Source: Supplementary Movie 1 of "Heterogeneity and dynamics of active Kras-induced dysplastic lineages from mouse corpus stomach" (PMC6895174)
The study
The authors grow organoid lines from the stomach corpus of mice in which active Kras is switched on by tamoxifen in Mist1-expressing chief cells. The lines are called Meta3 (metaplastic) and Meta4 (dysplastic), from glands taken 3 or 4 months after tamoxifen. They test the effects of Selumetinib, an inhibitor of MEK, which acts downstream of Kras.

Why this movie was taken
It is live imaging of organoids in 3D culture (Matrigel), by the text Meta4; the frames do not name the line. Left panel: DMSO vehicle control. Right panel: 1 µM Selumetinib. Treatment began one or two days after passaging, when organoids were spheroidal. Images are phase contrast (JuLI Stage recorder), with no fluorescent marker. Frames are 30 min apart; the printed clock runs from 0 to about 69 h. Each panel has a 500 µm scale bar.

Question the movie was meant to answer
How do the size, shape, internal appearance and survival of the organoids compare over about three days with vehicle or with the MEK inhibitor?

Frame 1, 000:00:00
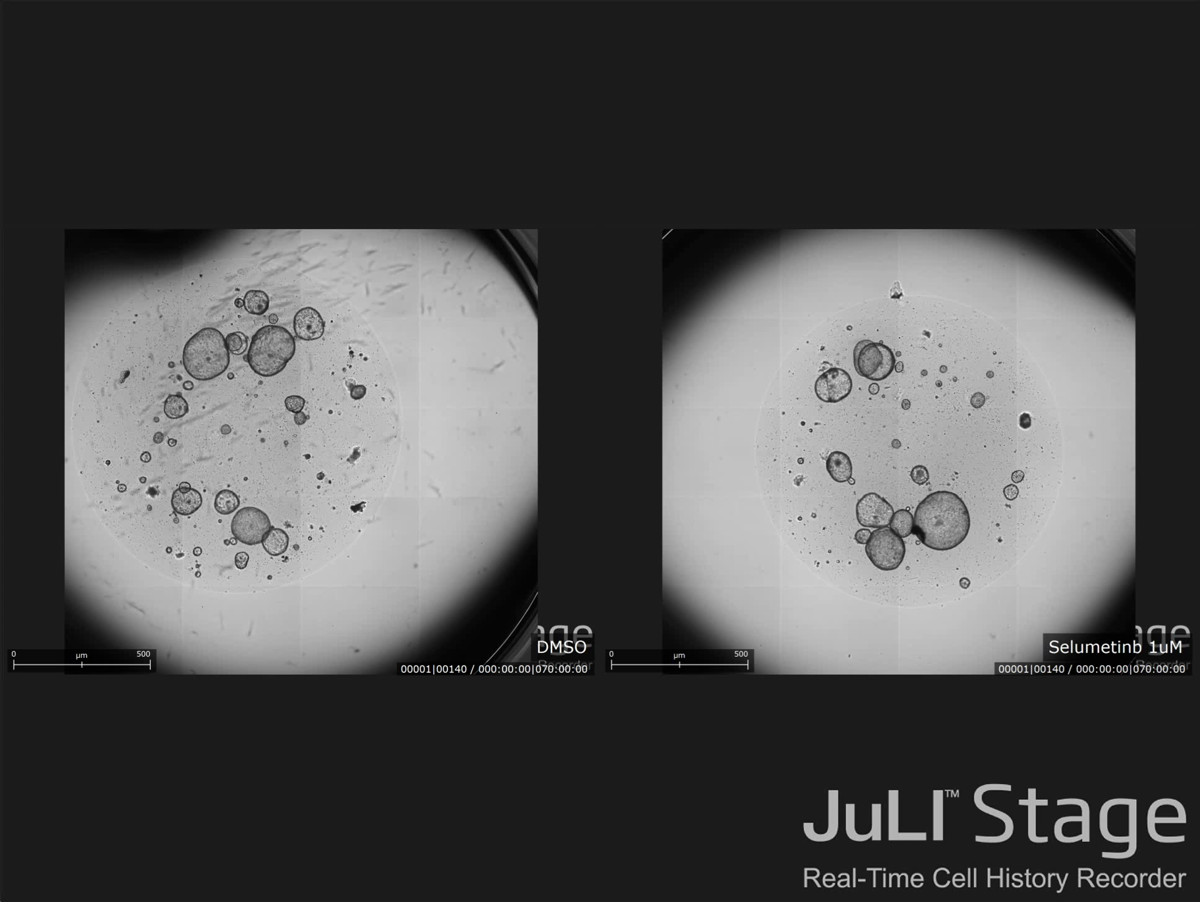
Each organoid is a closed sheet of gastric epithelial cells descended from chief-cell-derived glands, wrapped around a fluid-filled lumen and embedded in a Matrigel dome that supplies basement-membrane proteins. In such cysts the apical surfaces normally face the lumen. They enlarge as cells divide and as ion transport draws water inward, while junctions and cell tension hold the wall sealed and round. Here active Kras(G12D) should keep driving RAF, MEK and ERK, favouring proliferation and survival. Selumetinib blocks MEK, so the experiment asks how far these dysplastic (by the text, Meta4) cells depend on that branch to grow, keep their architecture and stay alive.

At time zero both wells hold intact, mostly spheroidal cysts, from a few tens of micrometres to about 200 µm across. Their smooth, sharp outlines and translucent centres fit a thin, continuous epithelium around an open lumen. Several contain specks or a dark clump, probably shed or dying cells trapped inside, though material in the wall could look similar. Small, dense bodies among them could be young organoids, single cells or debris from passaging. Overlapping cysts may lie at different depths rather than be fused. The two wells look broadly comparable, with no drug effect evident yet, so each organoid's starting size is its best baseline.

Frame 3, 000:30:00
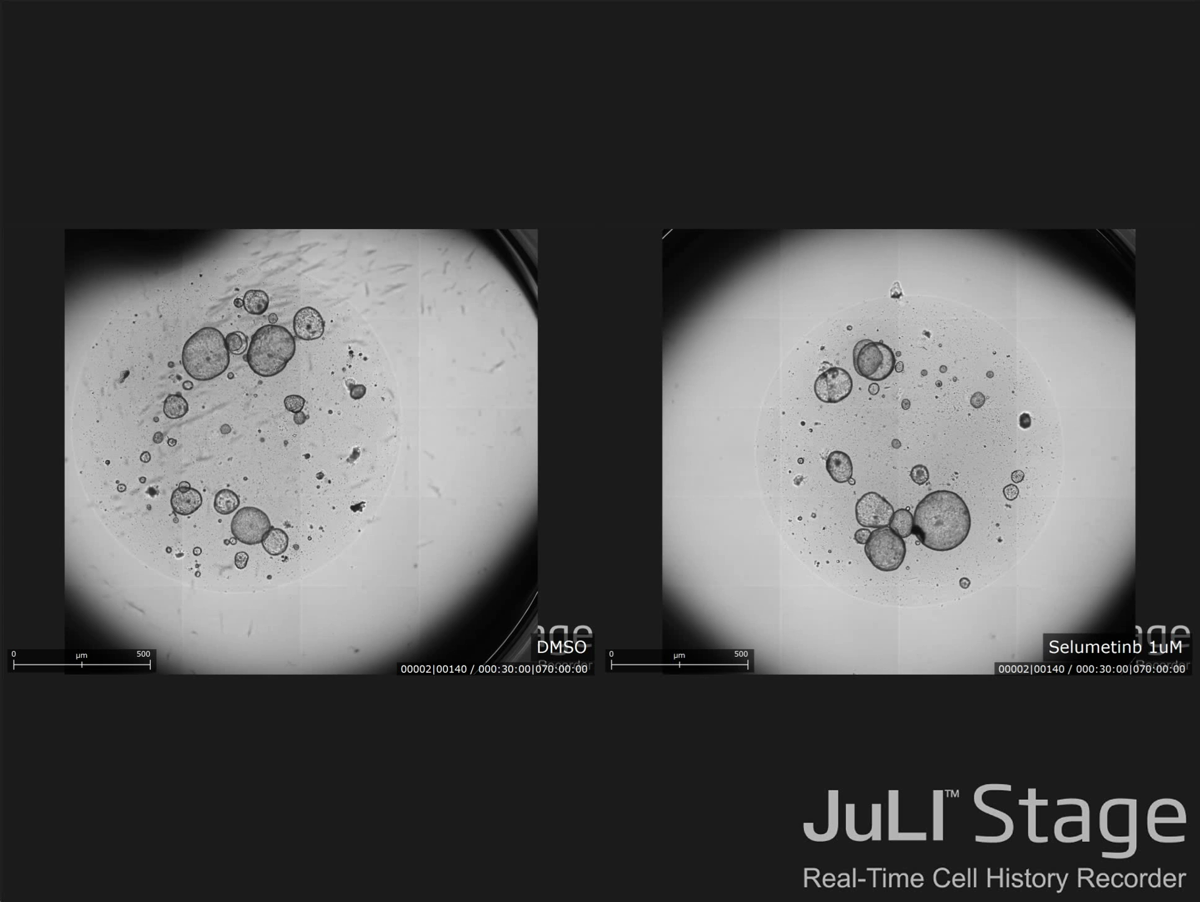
Neither set of organoids visibly changes over this half hour. The cysts keep their size, smooth outlines and translucent lumens with vehicle and with Selumetinib, and the dark clumps inside several of them stay put. The epithelial walls are therefore still sealed and holding their fluid, with no sign of abrupt rupture or collapse on exposure to the drug.

That does not mean MEK is still active. In other cells, MEK inhibitors lower ERK phosphorylation within minutes to an hour or so, though drug must first diffuse through Matrigel, and the frames do not show exactly when it was added. Effects on size should lag, because existing cyclins and survival proteins must decay and cells already committed to division can finish their cycle. Vehicle-treated cysts also need longer than 30 minutes to add enough cells or lumen fluid to enlarge measurably, so this interval cannot yet separate the treatments.

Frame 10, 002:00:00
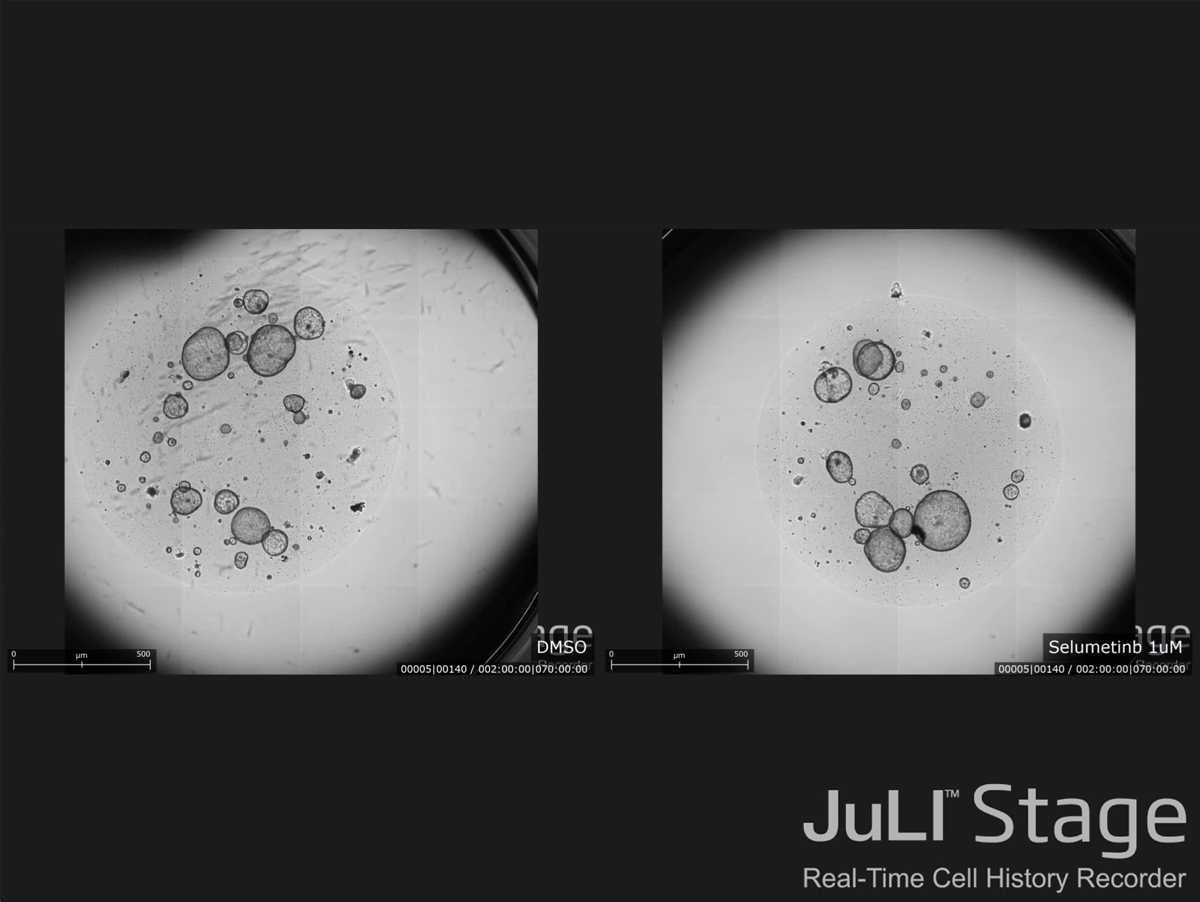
The organoids in both wells are still holding steady at two hours. With vehicle and with Selumetinib, each cyst keeps its diameter, rounded outline and translucent lumen, and neighbours that touch or overlap stay as separate outlines. The dark material inside some cysts neither builds up nor clears noticeably, so there is no visible wave of cell shedding or death.

This adds a little about fluid balance. In other epithelial organoids, strongly stimulating ion secretion can swell the lumen within an hour or two, and a leaking wall can let it shrink just as fast. The steady cysts therefore argue against a large, rapid effect of the drug on secretion or on the junctional seal. Growth is harder to judge: if the cells divide about once a day, two hours would widen a cyst by only a few percent, near the limit of what these frames resolve. ERK signalling may already be falling in the treated cells, but nothing in their form reports it yet.

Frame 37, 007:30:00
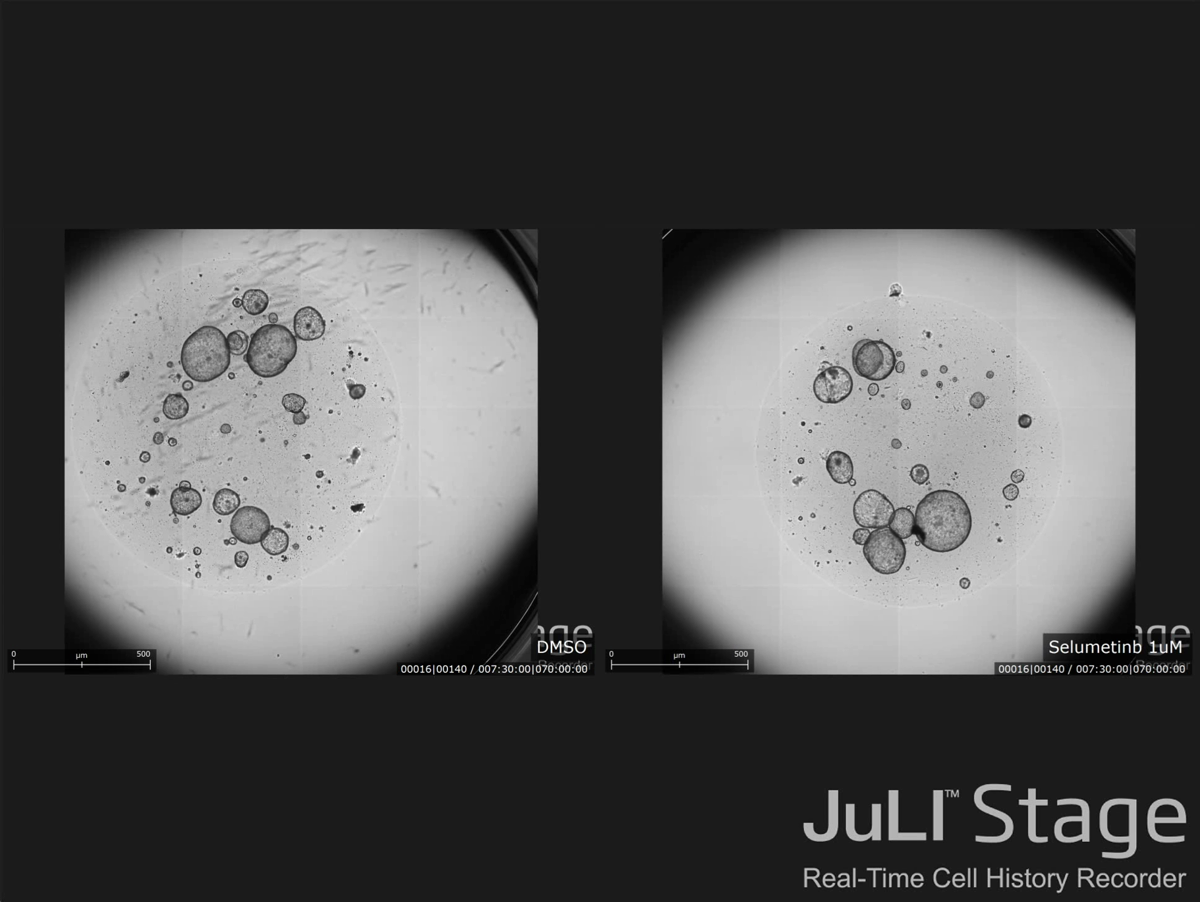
The organoids in both wells enlarge only slightly over these five and a half hours, and Selumetinib has not yet slowed them. Cyst diameter rises by a median of about 2% with vehicle and 3% with the drug. The largest cysts barely change, while several smaller ones in each well gain 5-8%, so treated cysts are at least keeping pace. Their walls stay smooth and sealed, and no general wave of death has begun. If wall area doubled daily at constant cell density, diameter should have risen about 10% since the start. Most vehicle cysts fall short of that, so they are probably expanding more slowly, or adding cells by packing or thickening the wall without taking on much fluid. If MEK is already blocked, the treated cells can still fill their lumens, perhaps because growth already under way carries on.

One isolated, very dense body near the treated dome's edge changes from elongated to round without clearly changing in area, and its interior begins to pale. It may be an organoid compacting or reopening a lumen, or just a shift in focus; a single object cannot be assigned to the drug.

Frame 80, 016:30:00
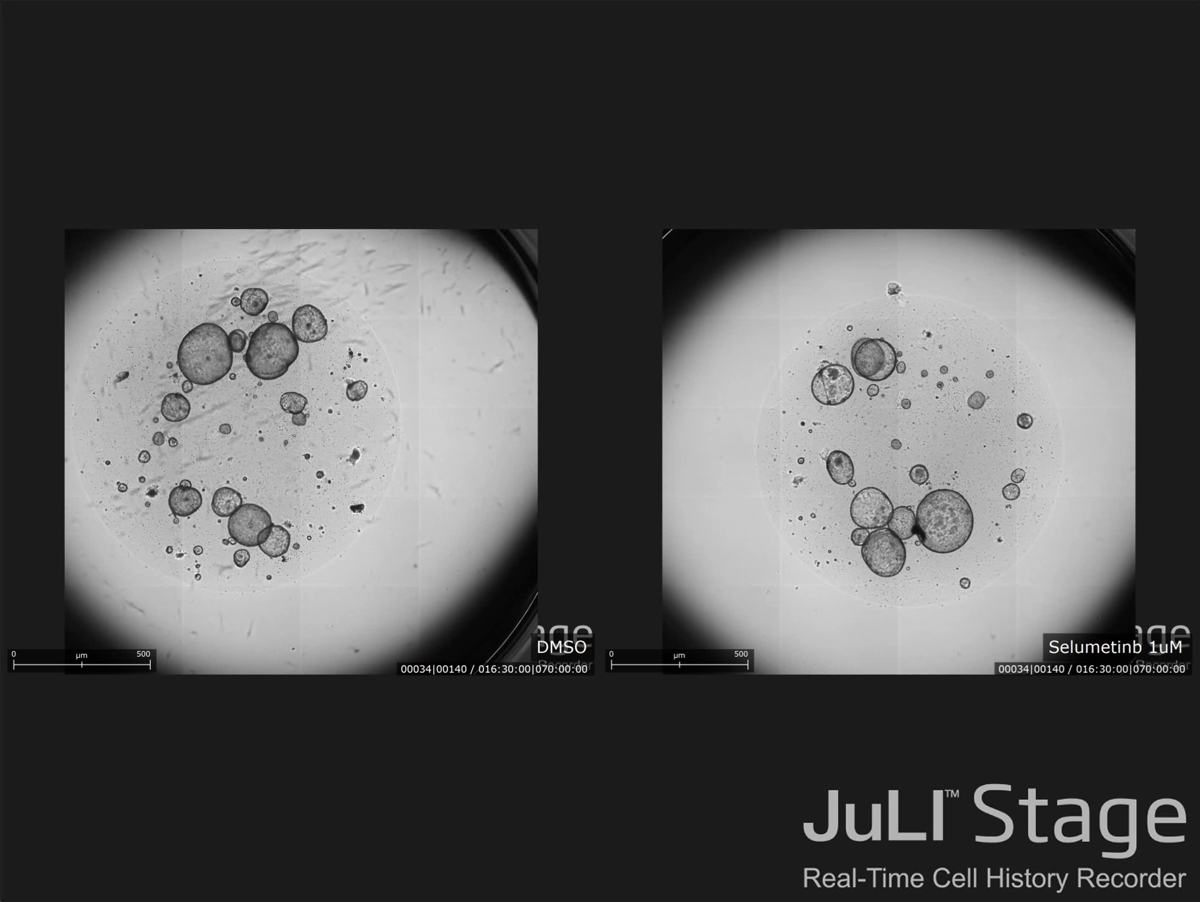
The vehicle organoids have begun to expand steadily, and a small growth gap is opening. Since 7.5 hours most vehicle cysts have widened by 11-16%, including the largest, and stay smoothly sealed, as expected if their cells add wall and draw in fluid. Selumetinib-treated cysts also grow, but by a median of about 7%, and the largest by only 3%. Slower division or fluid uptake after MEK inhibition would fit, though the treated range still overlaps the vehicle one. In the vehicle well, the small organoid wedged between the two biggest cysts narrows and its inner part darkens, so it may be losing fluid, being squeezed or partly overlapped.

A compact, dark vehicle organoid near the dome's edge rounds up and clears into a small cyst about a third wider, probably by opening or refilling a lumen. The dense treated organoid noted earlier clears similarly and widens by about a quarter, so this behaviour need not be a drug effect.

The largest treated cyst develops a coarser, mottled interior. Shed cells or uneven wall thickness could cause this, as could a focus shift; its intact outline argues against widespread wall breakdown.

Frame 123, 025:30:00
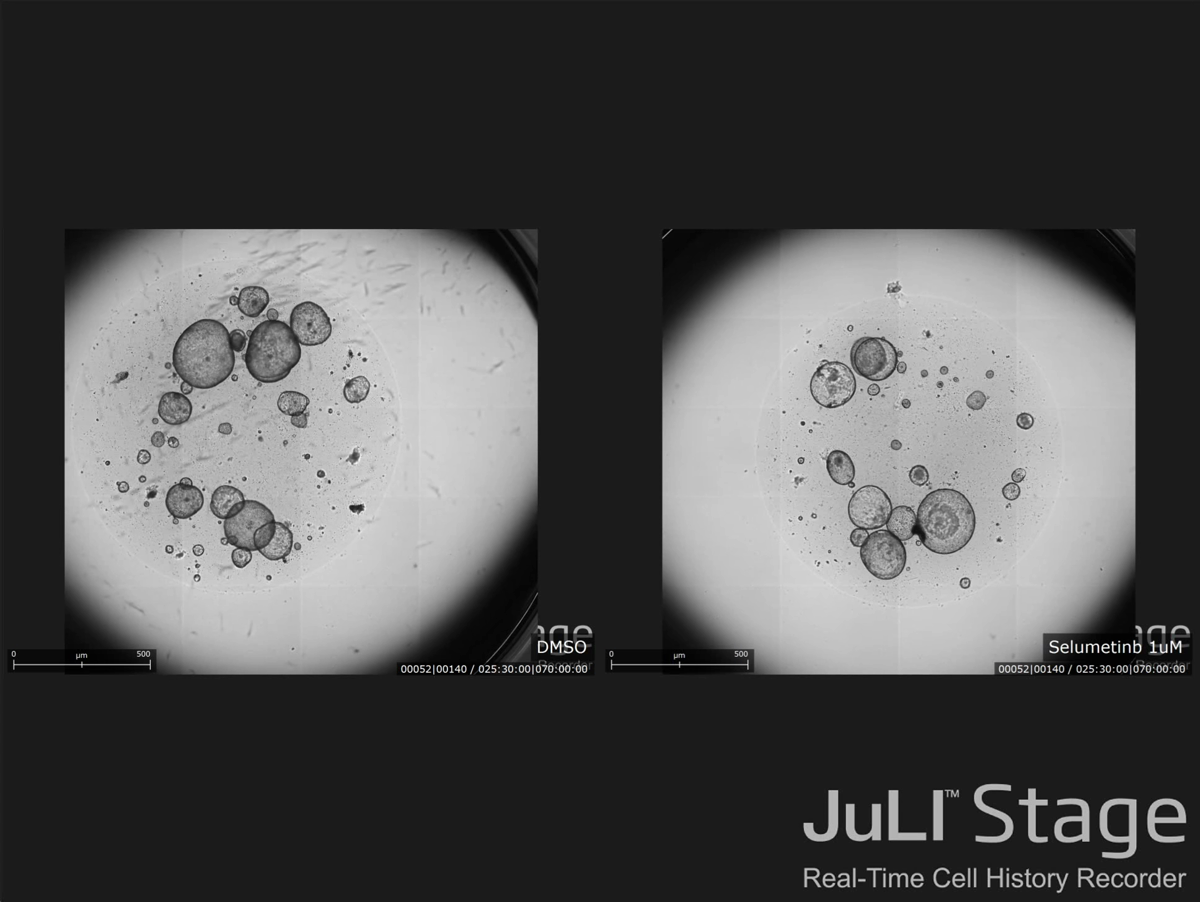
The vehicle organoids now expand at their fastest so far, while most treated cysts slow sharply, so MEK activity probably supports enlargement here. The largest vehicle cyst gains about 13% in diameter over nine hours, or roughly a quarter more wall area if near-spherical, and many smaller ones gain 14-21%. Walls stay smooth, so added cells, stretching or both keep pace with lumen filling; neighbours in the lower cluster overlap more deeply without visibly merging. Treated cysts gain a median of about 3% and the largest only 2%, though a few still manage about 10%. With one well per condition, the comparison remains tentative.

One of those still growing, an upper treated cyst, has carried a thin partition across its lumen since the start. The partition gives way at about 24 hours, within an hour, and the two compartments become one while the outer wall stays whole. In other epithelial organoids separate lumens also end as a single one (PMC12238380); stretch during filling may have broken this one.

Inside the largest treated cyst, scattered mottling gathers into a central disc with concentric rings. Shed cells or mucus settling on the lumen floor would probably look like this, though wall folding or focus could contribute; phase contrast cannot tell whether the material is dead.

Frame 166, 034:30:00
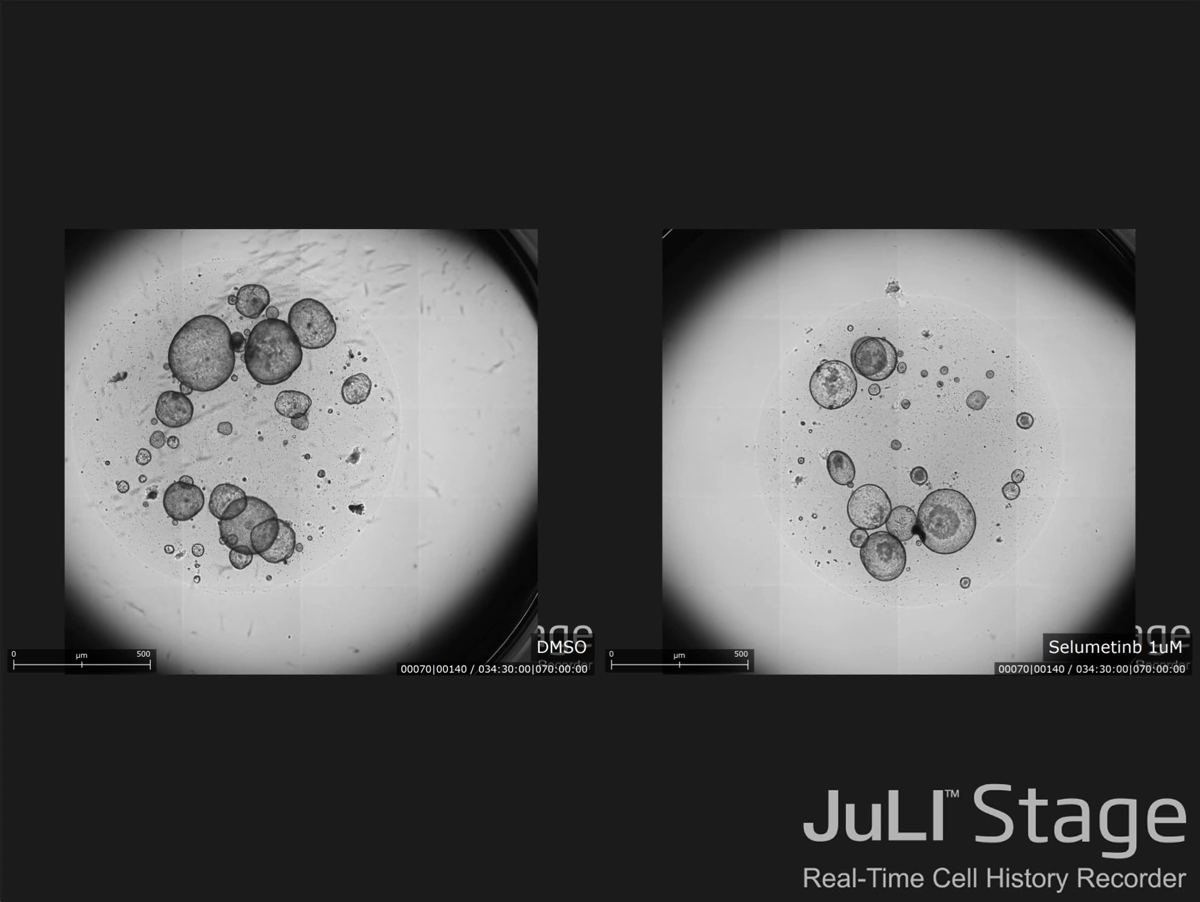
The vehicle organoids keep enlarging while the Selumetinib-treated ones have nearly stalled, so the growth gap is widening. The largest vehicle cyst gains another 9% in diameter and the biggest cyst in the lower cluster about 15%, overlapping its neighbours further with no visible merging. Their smooth walls suggest that cell addition still keeps pace with lumen filling. Treated cysts gain a median of only 1%, yet the large ones stay round and sealed, so their walls still hold fluid. MEK inhibition is therefore probably limiting cell division, fluid uptake or both.

One small treated cyst in the middle of the dome breaks that pattern. At about 34 hours it loses roughly a tenth of its diameter within half an hour while keeping its shape. A loss that abrupt fits a brief leak or contraction of the wall better than slow reabsorption.

Inside the largest treated cyst, the ringed disc gives way to a darker, lumpier central mass, and similar dark material gathers in several treated neighbours. Shed cells clumping with mucus would fit, and weakened ERK survival signalling could increase shedding. However, the second-largest vehicle cyst also grows mottled inside, so luminal build-up is not unique to the drug, and these images cannot show whether the cells are dead.

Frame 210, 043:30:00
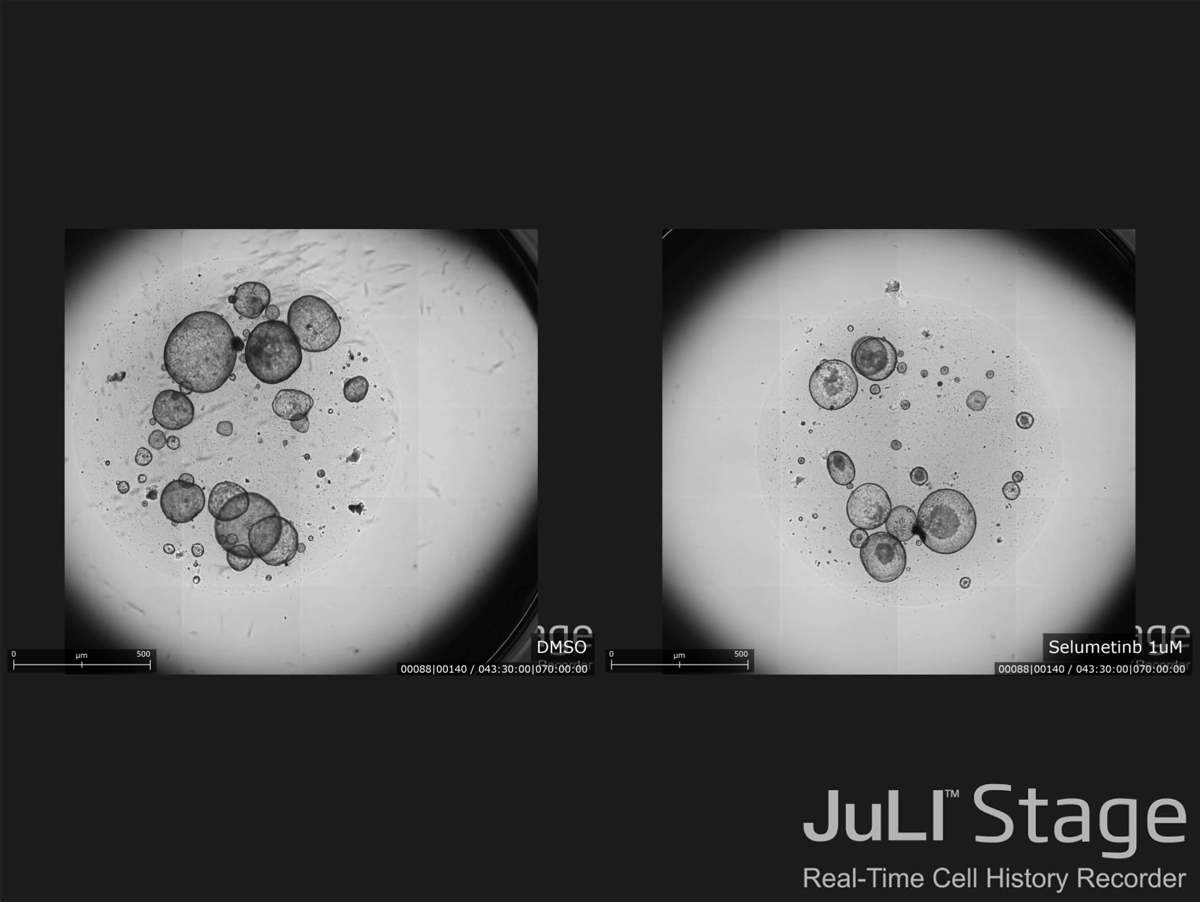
The vehicle organoids keep expanding on average, but no longer all together, while the Selumetinib-treated ones stay almost fixed in size. The largest vehicle cyst gains about 8% in diameter and its upper neighbour about 12%, with smooth walls. The second-largest peaks at about 40 hours, then begins to shrink and darken. The small organoid wedged between these two big cysts contracts to a compact, opaque body by about 41 hours, so it has probably lost its lumen. The vehicle cyst that opened from a compact, dark body near the dome's edge also deflates and darkens between about 39.5 and 42.5 hours. A partial leak or fluid reabsorption, leaving the same cells around less lumen, would explain this, so volume loss can occur without the drug.

It occurs with the drug too. At about 40 hours the smaller of two touching treated cysts near the dome's edge loses about a fifth of its diameter within half an hour and darkens. Larger treated cysts remain round and sealed, implying that their barrier and fluid balance outlast growth. Their luminal material consolidates: the lumpy mass in the largest becomes a more even disc, and a lower neighbour's forms a compact dark core. Settling and clumping of shed cells fits; continued shedding could offset any residual division, but neither is resolved here.

